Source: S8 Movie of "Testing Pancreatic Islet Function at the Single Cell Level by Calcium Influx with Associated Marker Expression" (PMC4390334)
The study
The authors image calcium in single cells of intact, isolated mouse and human pancreatic islets during repeated glucose challenges, then fix and stain the same islets for insulin, NKX6.1 and glucagon to identify the cells.

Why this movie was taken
It is a close view of part of one islet from a diabetic db/db mouse (type 2 diabetes model), chosen to follow two cells. Green is Fluo-4, a dye that is brighter when calcium rises; the marker stains are not in the movie. Two cells are circled in yellow. In the matching figure the left cell is glucagon-positive (α cell) and the right is insulin/NKX6.1-positive (β cell); the same left-right order is assumed here. Planned sequence, 18 frames per step: 2.5, 15, 2.5, 15, 2.5, 15 mM glucose, then 30 mM KCl in low glucose. Frames are about 17 s apart within a 5 min step, with unfilmed gaps for solution changes; 126 frames, 70X objective. No clock or scale bar is visible in the first and last frames.

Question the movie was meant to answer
Does calcium in each circled cell change across the glucose and KCl steps, and if so, when and in which direction?

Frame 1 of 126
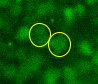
This is a patch of living islet from a db/db mouse, where β cells, α cells and other endocrine cells sit in direct contact. A healthy β cell metabolises glucose, and the rising ATP/ADP ratio closes its K-ATP channels. The membrane then depolarises, voltage-gated calcium channels open, and the calcium that enters triggers insulin release; gap junctions help β cells do this together. α cells work roughly in reverse, being electrically active and releasing glucagon when glucose is low, and usually quietening as it rises. Chronic overload in db/db islets is known to blunt or distort this coupling. The glucose steps will test the whole pathway, while KCl depolarises the membrane directly and so tests the calcium channels without needing metabolism.

At this first frame, in 2.5 mM glucose, the presumed β cell gives a weak, diffuse Fluo-4 signal, as expected if its K-ATP channels are open and it is near rest. The presumed α cell touching it is dimmer still, so it shows no obvious calcium peak, though one frame could fall between spikes. Several neighbours are brighter, perhaps from higher resting calcium, but Fluo-4 is a single-wavelength dye, so uneven loading or depth could explain this. Each cell's own change over time will be the real readout.

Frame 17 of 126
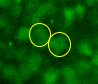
Over these roughly 4.5 minutes in 2.5 mM glucose, both circled cells hold a nearly flat calcium baseline. The presumed β cell stays weakly and evenly lit, as expected if open K-ATP channels are clamping its membrane near rest. This gives no sign of raised or oscillating low-glucose calcium in this cell. The presumed α cell brightens by only about 5%, with no spikes, although low glucose should favour its firing. Spikes lasting a few seconds would often be missed at one frame every 17 s, so it is not necessarily silent.

A cell bordering the α cell, on the side away from the β cell, does fire. Its calcium flashes up by about 40% in single frames, at frames 2 and 5, then stays mostly raised through frames 9 to 15 while still flickering. The flashes are confined to this one cell, so they are not drift or lamp noise. Repeated brief calcium entry in low glucose is what an α cell would be expected to show, but this cell is not identified. The bright neighbour on the α cell's other side fades gradually, perhaps through falling calcium or bleaching. Nothing spreads into the circled pair, so there is no coordinated wave here.

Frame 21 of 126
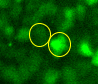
The presumed β cell has switched on its glucose response. Its calcium is still at baseline in frame 18, modestly raised at frame 19, the first planned 15 mM frame, and climbs steeply by frame 21. This fits glucose metabolism closing K-ATP channels until the membrane reaches the threshold for voltage-gated calcium entry, so this db/db cell keeps working coupling. The neighbour beyond it, and the cell next to that, are already bright at frame 19, so they crossed threshold sooner. The unfilmed solution change hides the true delay.

The presumed α cell does the opposite, dimming at frame 19 and staying low. Glucose, or signals from active β cells, may be quietening it. However, several cells below the pair also dim, so a slight focus shift or glucose-driven calcium uptake into the ER could contribute. The response is patchy: some cells surge while others stay low, perhaps reflecting mixed cell types, different thresholds or weak coupling.

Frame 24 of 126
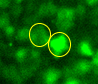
The glucose response is now recruiting more of the islet, and the presumed α cell joins late. The presumed β cell's calcium rise spreads through its whole cell body by frame 23 and holds at frame 24, as sustained entry through voltage-gated channels would produce. Its centre is saturated, so its true peak is hidden. A cell further along its side of the islet climbs from frame 22, while others brighten abruptly at frame 24, including two below the α cell and a patch above the β cell. Their thresholds probably differ, with gap junctions perhaps synchronising some.

The α cell stays dim through frame 23, then rises clearly within one 17 s interval, so the quietening I suggested earlier was not sustained. Spill from the β cell is unlikely, because that cell was already bright at frame 23. α cells also have K-ATP and calcium channels, so glucose or paracrine signals could excite this one. Light from an active cell at another depth remains possible. Dimming followed by a rise, here and in some cells below, also fits early ER calcium uptake before depolarisation.

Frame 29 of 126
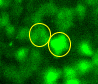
The islet's glucose response is still spreading cell by cell, while the presumed β cell stays fully engaged. Its calcium remains on a plateau for these roughly 85 s, as continued depolarisation and entry through voltage-gated channels would produce. Saturation would hide small oscillations, but calcium never returns to baseline.

A group of cells beyond the β cell, on the side away from the α cell, climbs gradually. Two already active cells strengthen mainly from frames 24 to 26, and a third emerges from background at frame 26 and keeps rising to frame 29. A more distant cell jumps at frame 28 and partly eases by frame 29, while the patch above the β cell fades slightly. Such staggered timing argues against one islet-wide wave and probably reflects different glucose thresholds with limited gap-junction coupling.

The presumed α cell builds on its late rise without clear spikes, stepping up again at frame 27 to about 50% above its low-glucose level. A single brief firing event is therefore unlikely, but out-of-focus light from an active neighbour is still possible.

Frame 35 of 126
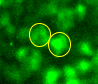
The presumed β cell is starting to lower its calcium while still, by the plan, in 15 mM glucose. Its plateau holds through about frame 34, then the saturated area shrinks clearly at frame 35, first toward its edges. Brief repolarisation, perhaps through calcium-activated or reopening K-ATP channels, would let pumps clear calcium faster than it enters. Its active neighbours beyond stay bright, which argues against a bath-wide or focus change, but one frame cannot separate an oscillation from a lasting decline.

The presumed α cell keeps climbing, to roughly 75% above its low-glucose level by frames 33 to 35, with brighter lobes around a dimmer centre, possibly the nucleus. It rises while the saturated β cell holds or weakens, and it shows its own internal structure. Both make out-of-focus light a weaker explanation, so this cell probably has raised calcium of its own in high glucose.

Other cells keep independent timing. An elongated cell below the α cell climbs steadily from frame 31, a distant cell beyond the β cell strengthens around frame 32, and another flares for frames 30 to 32, then fades. This supports weak coupling.

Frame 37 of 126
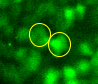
The islet has probably just returned to low glucose, since frame 37 is the first planned 2.5 mM frame, and several cells are now lowering their calcium. At frame 36 the presumed β cell recovers its bright area, so the drop at frame 35 was a brief fluctuation and not the lasting decline I suggested. By frame 37 it dims again but stays well above its starting baseline. As ATP falls, reopening K-ATP channels would repolarise the membrane, and pumps would then clear the calcium; this cell has only partly shut off.

The presumed α cell also dims and loses its lobed pattern, whereas falling glucose would be expected to excite it. Two active cells beyond the β cell and two below the α cell weaken too. However, a cell above the β cell flares abruptly and another below it stays bright or strengthens, so shut-off is not uniform. Tissue structures shift slightly across the unfilmed gap, so a focus change may contribute, and the next frames must confirm the decline.

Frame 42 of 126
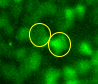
The islet is now shutting off in low glucose, gradually and unevenly, which supports the decline suspected at frame 37. The presumed β cell holds its calcium through frame 38, then drops at frames 39 to 40. It recovers slightly at frame 41 and ends lower at frame 42, still above its original baseline. A decline lasting over a minute suggests that channels are closing gradually or in bursts, probably as glucose washes out, ATP falls and K-ATP channels reopen. Slow removal could add to it: isolated db/db β cells clear calcium more slowly than normal ones, with reduced ER pump activity (PMC4180459).

The active cells below and beyond it also fade steadily, and the cell above that flared at frame 37 weakens. One cell beyond the β cell instead brightens from frame 38 to 42, which argues against bleaching as the whole explanation. It regains only about half of what it lost at the switch, and it had surged at the start of high glucose, so this is no clear sign of a cell excited by low glucose.

The presumed α cell falls by about a fifth to near its baseline, so low glucose has not visibly reactivated it. The flickering cell beside it, nearly silent late in high glucose, flashes again at frames 38 to 40. That fits α-like firing released by low glucose, though its identity is unknown.

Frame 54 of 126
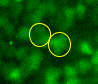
The presumed β cell completes most of its shut-off in low glucose. After a small rebound at frame 44 and another at frame 48, its calcium falls over about three minutes, and by frame 54, the last planned 2.5 mM frame, a dim, even signal remains, roughly a fifth above its original baseline. Such a slow, uneven tail suggests calcium entry was fading in weakening bursts, probably as metabolism slowed and K-ATP channels reopened, with pumps and perhaps ER release shaping it. The response is therefore largely reversible, if sluggish, in this db/db cell.

The two cells above it also fade, while the one beyond stays bright, so bleaching or focus alone is unlikely to explain the decline.

The presumed α cell remains quiet. Its faint glow sits against the β cell and dims with it, so it may be partly stray light. Two other cells fire brief, separate calcium events. The flickering cell beside the α cell flashes at frames 43 to 45, 49 and 54. Far below, the cell that flared at frames 30 to 32 in high glucose fires again at frames 49 and 54, its calcium signal about doubling each last time for a single frame. That second cell is active in both glucose levels, so its firing looks spontaneous.

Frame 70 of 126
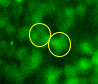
The islet answers its second planned 15 mM glucose step with a shared dip and then a weak, late rise. At frame 55, the first of the step, most cells lose about 5 to 25% of their signal at once, including both circled cells. Glucose-driven pumping of calcium into the ER can do this before depolarisation, although that dip is reported to be smaller in isolated db/db β cells (PMC4180459); a focus or solution-change effect could contribute.

Calcium in the presumed β cell stays low through about frame 63, then rises by about 25% by frame 71, far short of its first surge. Glucose may now close fewer K-ATP channels, or the earlier activity may have left calcium channels partly inactivated or the membrane harder to depolarise. Dye bleaching could shrink the response but would not delay it.

The presumed α cell is lowest at frames 55 to 57, then climbs by about 40% to frame 70 and regains its lobed pattern. Its second dip-then-rise in high glucose makes glucose-linked excitation more likely, and the β cell's small change makes stray light a weaker explanation. The elongated cell below follows a similar course.

Beyond the β cell, the neighbour that was bright in low glucose fades while another strengthens. The spontaneously firing cell far below the α cell flares once more at frames 67 to 68.

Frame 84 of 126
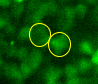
The islet has returned to low glucose, and its cells respond in opposite directions from frame 73, the first frame of the planned step. The presumed β cell's weak second response ebbs: calcium falls by about 12% at frame 73 and, apart from a brief lift at frame 79, stays down, as expected if K-ATP channels reopen and calcium entry falls.

The presumed α cell drops by about 15% at the same frame, loses its lobes and stays low. This second fall in low glucose strengthens the case that its calcium follows glucose upward, though brief spikes could be missed. That need not mean more glucagon release: in healthy mouse islets glucose can suppress glucagon without lowering α-cell calcium (PMC3471958).

Beyond the β cell, one cell brightens, strongest around frames 75 to 79, then eases, while its neighbour below dims. It had also surged in the first high-glucose step, so it is not simply a low-glucose cell. A cell at the far edge keeps brightening, as it has since about frame 60, and a compact cell below the α cell starts a slow climb. These rises ignore the glucose switch, so they may reflect gradual calcium loading or focus drift. The flickering cell beside the α cell fires often again, while the distant spontaneous firer flares near frames 81 to 83.

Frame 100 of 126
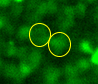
The presumed β cell has not answered the third planned 15 mM glucose step, about 2.5 minutes in, while a cell beyond it responds strongly. Its calcium falls slightly at frame 91 and stays low to frame 100, so its K-ATP channels probably still hold the membrane below threshold, or its calcium channels are less available. Its second response was also late, so this could be delay rather than failure.

The neighbour beyond jumps by about 30% at frame 91, the first frame of the step, holds to about frame 97, then eases. This repeats its immediate surge in the first high-glucose step, so glucose probably excites it. The cell at the far edge also steps up and then saturates, but it was already climbing through the low-glucose step.

The presumed α cell gains only about 10% at frame 91 and loses it within about 85 s. A fixed bright speck in the tissue blurs at this same switch, so the focal plane probably shifted, and small steps up or down here should not be read as calcium. The compact cell below the pair keeps its slow climb across the switch, so dye loss alone cannot explain the dim cells, and that rise is not tied to glucose.

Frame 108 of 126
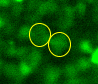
The presumed β cell finishes the third planned 15 mM glucose step without a clear calcium rise, its signal flat within about 3% through frame 108, the last frame of that step. Strong first, weak second and absent third responses suggest progressive rundown of its glucose response. Metabolism may no longer close enough K-ATP channels, or calcium channels may be inactivated; dye loss could also hide a small rise. The schedule alone need not do this, because a β cell in the companion movie of a healthy islet still responds in this step, about two minutes in.

Delay cannot be excluded, because other cells are only now responding. One beyond the β cell and the elongated cell below the α cell have risen by about 20 to 25% since early in the step, gradually and late. The presumed α cell gains only about 7% since frame 96, too little to count as a repeat of its earlier glucose-linked rises.

The islet still contains active cells: the far cell beyond the β cell stays saturated, its nearer neighbour remains raised, and the compact cell below the α cell strengthens until about frame 103, then holds. Glucose therefore probably still reaches this area. The planned KCl step should help separate failed metabolic coupling from lost calcium entry or dye.

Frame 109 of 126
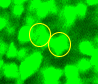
KCl has probably just depolarised the whole islet, since frame 109 is the first planned frame in 30 mM KCl. Raising outside potassium to this level shifts the potassium equilibrium potential to roughly −40 mV, so even cells with open K-ATP channels depolarise and their voltage-gated calcium channels open. Nearly every cell brightens between consecutive frames, unlike the patchy glucose responses; this synchrony reflects a shared stimulus, not restored coupling. The unfilmed gap hides the rise itself.

The presumed β cell goes from dim to saturated, so it still has working dye and calcium entry. This makes the dye loss or lasting channel inactivation I offered at frame 108 unlikely as the main cause, and points upstream, to glucose metabolism or K-ATP closure.

The presumed α cell also rises strongly, saturating mainly on its β-cell side. Stray light from its bright neighbours may add to this, but it probably remains excitable too, so its flat third glucose response was not simply cell death. Saturation prevents comparing peak sizes.

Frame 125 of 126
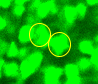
Under the planned KCl step, the islet's cells hold raised calcium for about 4.5 minutes instead of pulsing and recovering. High outside potassium keeps their membranes depolarised, so the non-inactivating part of the calcium current, probably mostly L-type channels, can keep balancing the pumps that remove calcium. The presumed β cell stays saturated throughout with almost the same outline, so it can sustain calcium entry for nearly a whole step. That strengthens the case that its failed third glucose response arose upstream of these channels, though saturation hides any early peak or partial decline.

The presumed α cell also stays high, easing slightly on the side away from the β cell. Its bright region keeps a distinct shape within the cell, so stray light alone is an unlikely source, and sustained entry of its own is more likely.

Weaker neighbours fade slowly, including a small cell below the α cell. Partial channel inactivation, calcium extrusion or bleaching could cause this; none show a return to rest.

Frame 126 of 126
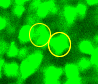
The islet does not visibly change over this last 17 s interval: both circled cells keep their calcium high under the planned KCl step, with the α cell's small differences no larger than frame-to-frame flicker. Depolarisation is therefore probably still holding calcium channels open, and the movie ends before any washout could show recovery.

Across the sequence, the presumed β cell's calcium rises strongly in the first high-glucose step, weakly and late in the second and not visibly in the third, then surges in KCl. This points to fading glucose coupling upstream of working calcium channels. Smaller and slower glucose responses are known in whole db/db islets (PMC4052007), but one cell cannot show whether diabetes is the cause here. The presumed α cell dips, then rises late in the first two high-glucose steps, by up to about 75% above baseline in the first and much less in the second. It falls in low glucose, stays nearly flat in the third step, and responds strongly to KCl. Its glucose-linked pattern remains tentative, and calcium alone does not show how much hormone either cell released.

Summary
In a β cell, glucose metabolism closes K-ATP channels, the membrane depolarises and calcium enters to trigger insulin release. α cells usually release less glucagon as glucose rises, though their calcium need not fall (PMC3471958).

In 2.5 mM glucose (frames 1-18, about 5 min), both circled cells held low calcium, while an unidentified cell bordering the α cell fired brief flashes. In the first planned 15 mM step (19-36), the presumed β cell rose within about 35 s of imaging and stayed high. The presumed α cell dimmed, rose about 85 s in (frame 24), and climbed to about 75% above baseline. In low glucose (37-54), the α cell dimmed promptly, while the β cell declined over minutes. The second 15 mM step (55-72) began with a dip in most cells, then gave weak, late rises in both circled cells, which reversed at frame 73. The third (91-108) clearly raised neither, although one neighbour jumped and others rose slowly and late.

At planned KCl (frame 109), nearly all cells brightened together, and both circled cells stayed high to frame 126, about 5 min. Direct depolarisation thus still opened calcium channels after glucose had stopped visibly doing so in the β cell.

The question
The movie answers this partly. The presumed β cell's calcium rises strongly at frames 19-21, falls mainly over 37-54, rises weakly by 65-71 and falls at 73. It shows no rise over 91-108, then a strong rise at 109. The presumed α cell dips at 19, rises from 24 to 36, falls at 37, dips at 55 and rises again by about 70, and falls at 73; it stays nearly flat in the third step and rises at 109.

The β cell's first response, the α cell's first rise and both KCl responses are clear; the smaller changes are less secure. Abrupt field-wide changes match the planned step boundaries, but gaps hide exact onsets, 17 s sampling can miss spikes, saturation hides peaks, focus shifts at some switches (clearly at 91), and identities rest on the assumed left-right order.

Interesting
1. The presumed β cell's glucose response fades while its KCl response survives. A β cell in the companion healthy-islet movie still responds in the third step, so the schedule alone need not exhaust a cell. This could mean failing metabolism or K-ATP closure. I am moderately confident of a fault upstream of calcium entry, but one cell per condition cannot show that diabetes causes it. Adding tolbutamide to a non-responding cell, with ATP/ADP imaging and control islets, would test this.

2. The cell bordering the presumed α cell flashes more often in low glucose (about 12, 8 and 9 of 18 frames in the three low steps) than in high (3, 6 and 4), and almost stops at frames 23-36. It therefore behaves more like a classic α cell than the circled one, whose calcium follows glucose upward. The flashes are certain, the identity is not; faster imaging with glucagon and somatostatin staining of that cell would settle it.

3. The presumed α cell and many neighbours dip as high glucose arrives, most clearly at frames 19 and 55. ER calcium uptake before depolarisation could explain this, and has been seen in isolated β cells, though less in db/db ones (PMC4180459). My confidence is low because focus or solution-change effects could contribute. An ER calcium sensor, SERCA block and ratiometric imaging would help.

